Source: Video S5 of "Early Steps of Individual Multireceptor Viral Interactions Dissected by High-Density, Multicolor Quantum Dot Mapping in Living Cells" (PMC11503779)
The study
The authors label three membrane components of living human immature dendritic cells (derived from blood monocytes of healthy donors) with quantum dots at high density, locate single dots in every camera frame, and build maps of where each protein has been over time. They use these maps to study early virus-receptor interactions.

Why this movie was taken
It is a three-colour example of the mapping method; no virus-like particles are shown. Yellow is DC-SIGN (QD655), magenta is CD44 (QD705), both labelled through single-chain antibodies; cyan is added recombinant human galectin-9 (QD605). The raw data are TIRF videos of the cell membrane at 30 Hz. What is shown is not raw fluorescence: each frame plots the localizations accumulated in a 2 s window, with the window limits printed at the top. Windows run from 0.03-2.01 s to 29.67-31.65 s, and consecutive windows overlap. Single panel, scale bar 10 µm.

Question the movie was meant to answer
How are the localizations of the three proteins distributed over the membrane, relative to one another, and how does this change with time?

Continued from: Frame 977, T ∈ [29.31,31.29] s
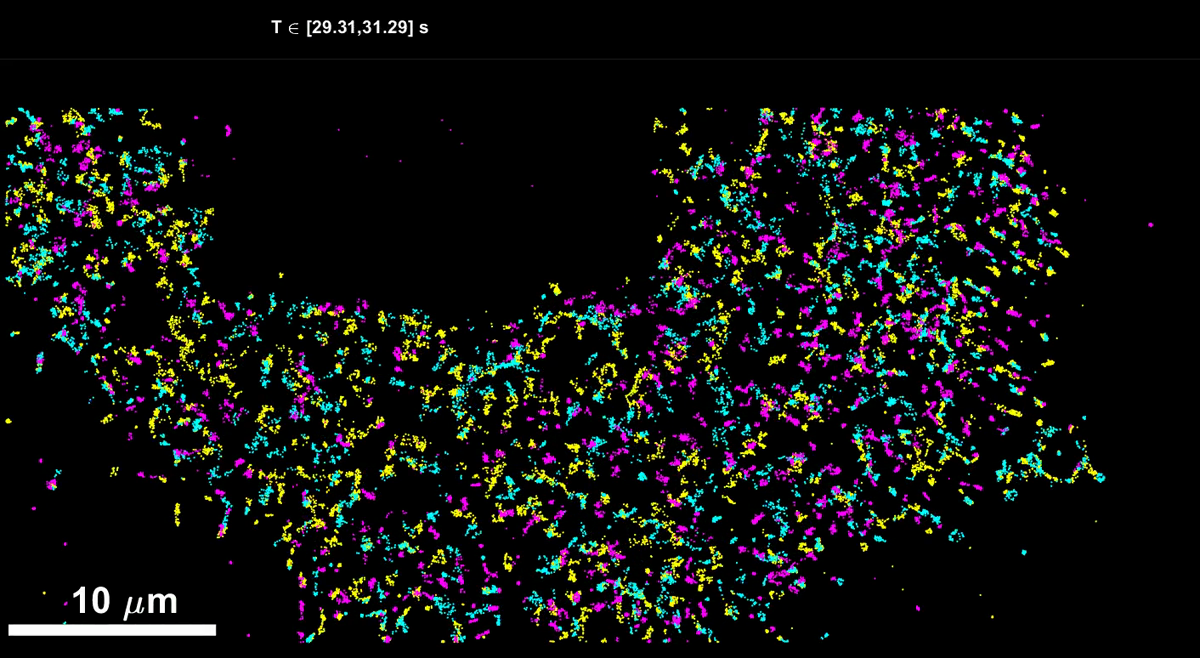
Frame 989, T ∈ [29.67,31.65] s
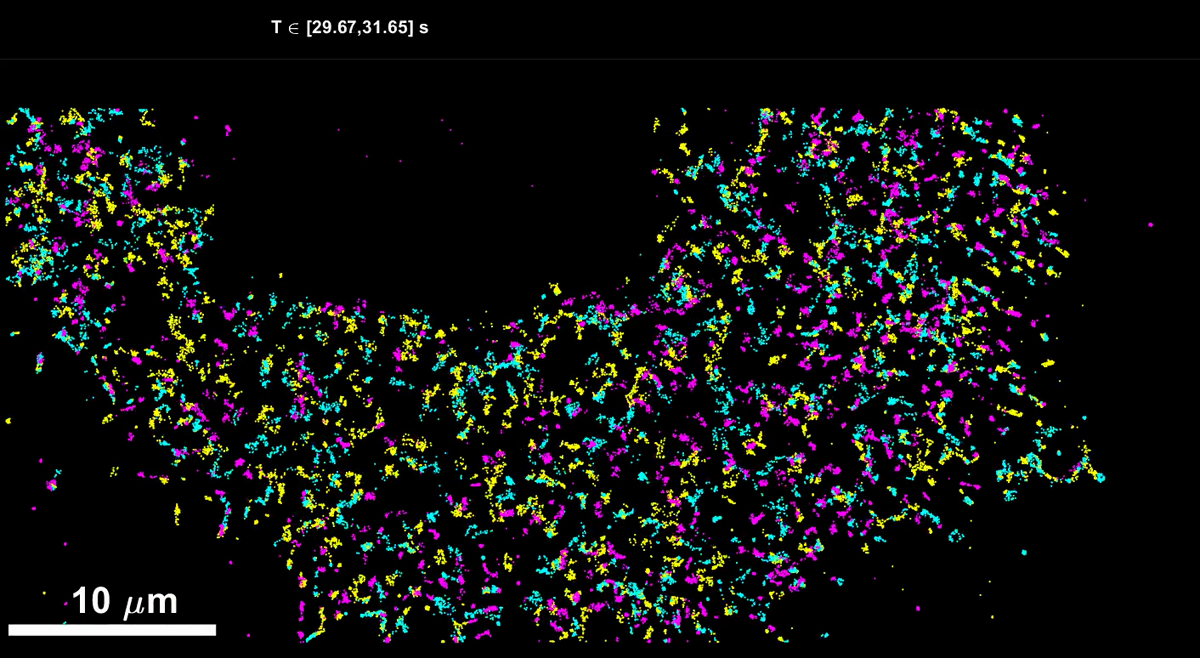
The dendritic cell's membrane organisation barely changes in this last step, and little change is expected: the two windows share 1.62 of their 1.98 s, so features that persist here are mostly the same localizations counted again.

The clearest turnover is above the unvisited patch inside the concave edge, where DC-SIGN's arch becomes patchier while the gap stays open. The arch was therefore probably a passing track rather than the barrier itself. Deeper in the lobe, DC-SIGN still continues the line of galectin-9's loose column with little overlap, so shared guidance remains possible but untested. The outer-corner path and edge-directed tracks also hold, as does the empty patch at the left arm's base, though none of this is new independent evidence.

The movie ends as it began, with DC-SIGN, CD44 and galectin-9 interspersed and only locally mixed. Proximity in these maps cannot show whether galectin-9 bridges either receptor.

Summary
The glass-facing membrane of this dendritic cell acts as a fluid surface with lasting local constraints. From the first window (0.03-2.01 s), DC-SIGN, CD44 and added galectin-9 share one crescent-shaped area, cut off by the camera field, whose outline holds to the end (31.65 s). Interior molecules retrace small areas, spread into loose patches or follow narrow routes. About 60 to 70% of the interior a species occupies is occupied again 2 s later, against 25 to 30% by chance; most of this excess is gone by 8 s. CD44 persists most. Diffusion with transient confinement best explains this, with some blinking. Galectin-9's 4 µm band (13.17-15.15 s) and its ring with DC-SIGN (24.51-26.49 s) broke up within seconds.

Some features outlast their visitors. Edge-directed tracks persist at the fanned margin, and an outer-corner path is always at least partly traced. A 2 µm patch inside the concave edge is never entered at its core. A galectin-9-rich patch near the lobe's outer edge lasts more than 10 s. DC-SIGN leaves a sparse central area between 11.61-13.59 and 16.47-18.45 s and returns by 29.31-31.29 s. Cortical actin or membrane shape probably underlies some of these.

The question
The movie answers this partly. The three proteins are interspersed over the same membrane without large-scale co-clustering, as the windows at 0.03-2.01, 16.47-18.45 and 29.67-31.65 s show. CD44 is relatively richer in the fanned lobe, about a third of what is plotted there against under a quarter elsewhere. At about 0.5 µm, each pair is no closer than when one map is shifted by 3 µm. Finer overlap cannot be judged, because plotted points hide one another. The overall distribution is stable while local neighbourhoods change over seconds.

The movie does not show whether galectin-9 binds either receptor, or how much turnover is motion rather than blinking. It shows only labelled molecules in one cell, without a galectin-9-free control. The empty centre of the crescent is probably the bright cell body, where dots cannot be resolved, as in raw recordings of a similar cell from this study.

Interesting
First, the 2 µm unvisited patch persisted through all 31 s while its bordering molecules changed, although almost all other interior membrane was visited. I am fairly confident that the cause is physical: lifted membrane or a cortical barrier. A membrane dye with variable-angle TIRF, plus an actin label, would separate the two.

Second, DC-SIGN and galectin-9 repeatedly traced the outer-corner path, and CD44 joined it at 21.45-23.43 s for about 5 s. This suggests a thin protrusion guiding different molecules, perhaps a place where receptors could meet virus. The galectin-9 spot at its tip never moves and is probably a stuck dot. I am fairly confident of the shared route, but not of its function. Membrane imaging, actin disruption and added virus-like particles would test these ideas.

Third, CD44 formed compact clumps beside loose patches (3.45-5.43 and 21.45-23.43 s), perhaps tethered and free pools. In endothelial cells, single CD44 dots alternate between seconds-long immobilization on the cytoskeleton and bursts of mobility (PMC7548125). My confidence is low here, because a few dots could produce this and the three dot types may blink differently. Single-dot trajectories, CD44 lacking its ERM/ankyrin-binding tail, and lactose to block galectin-9 would distinguish cortical tethering from glycan crosslinking.

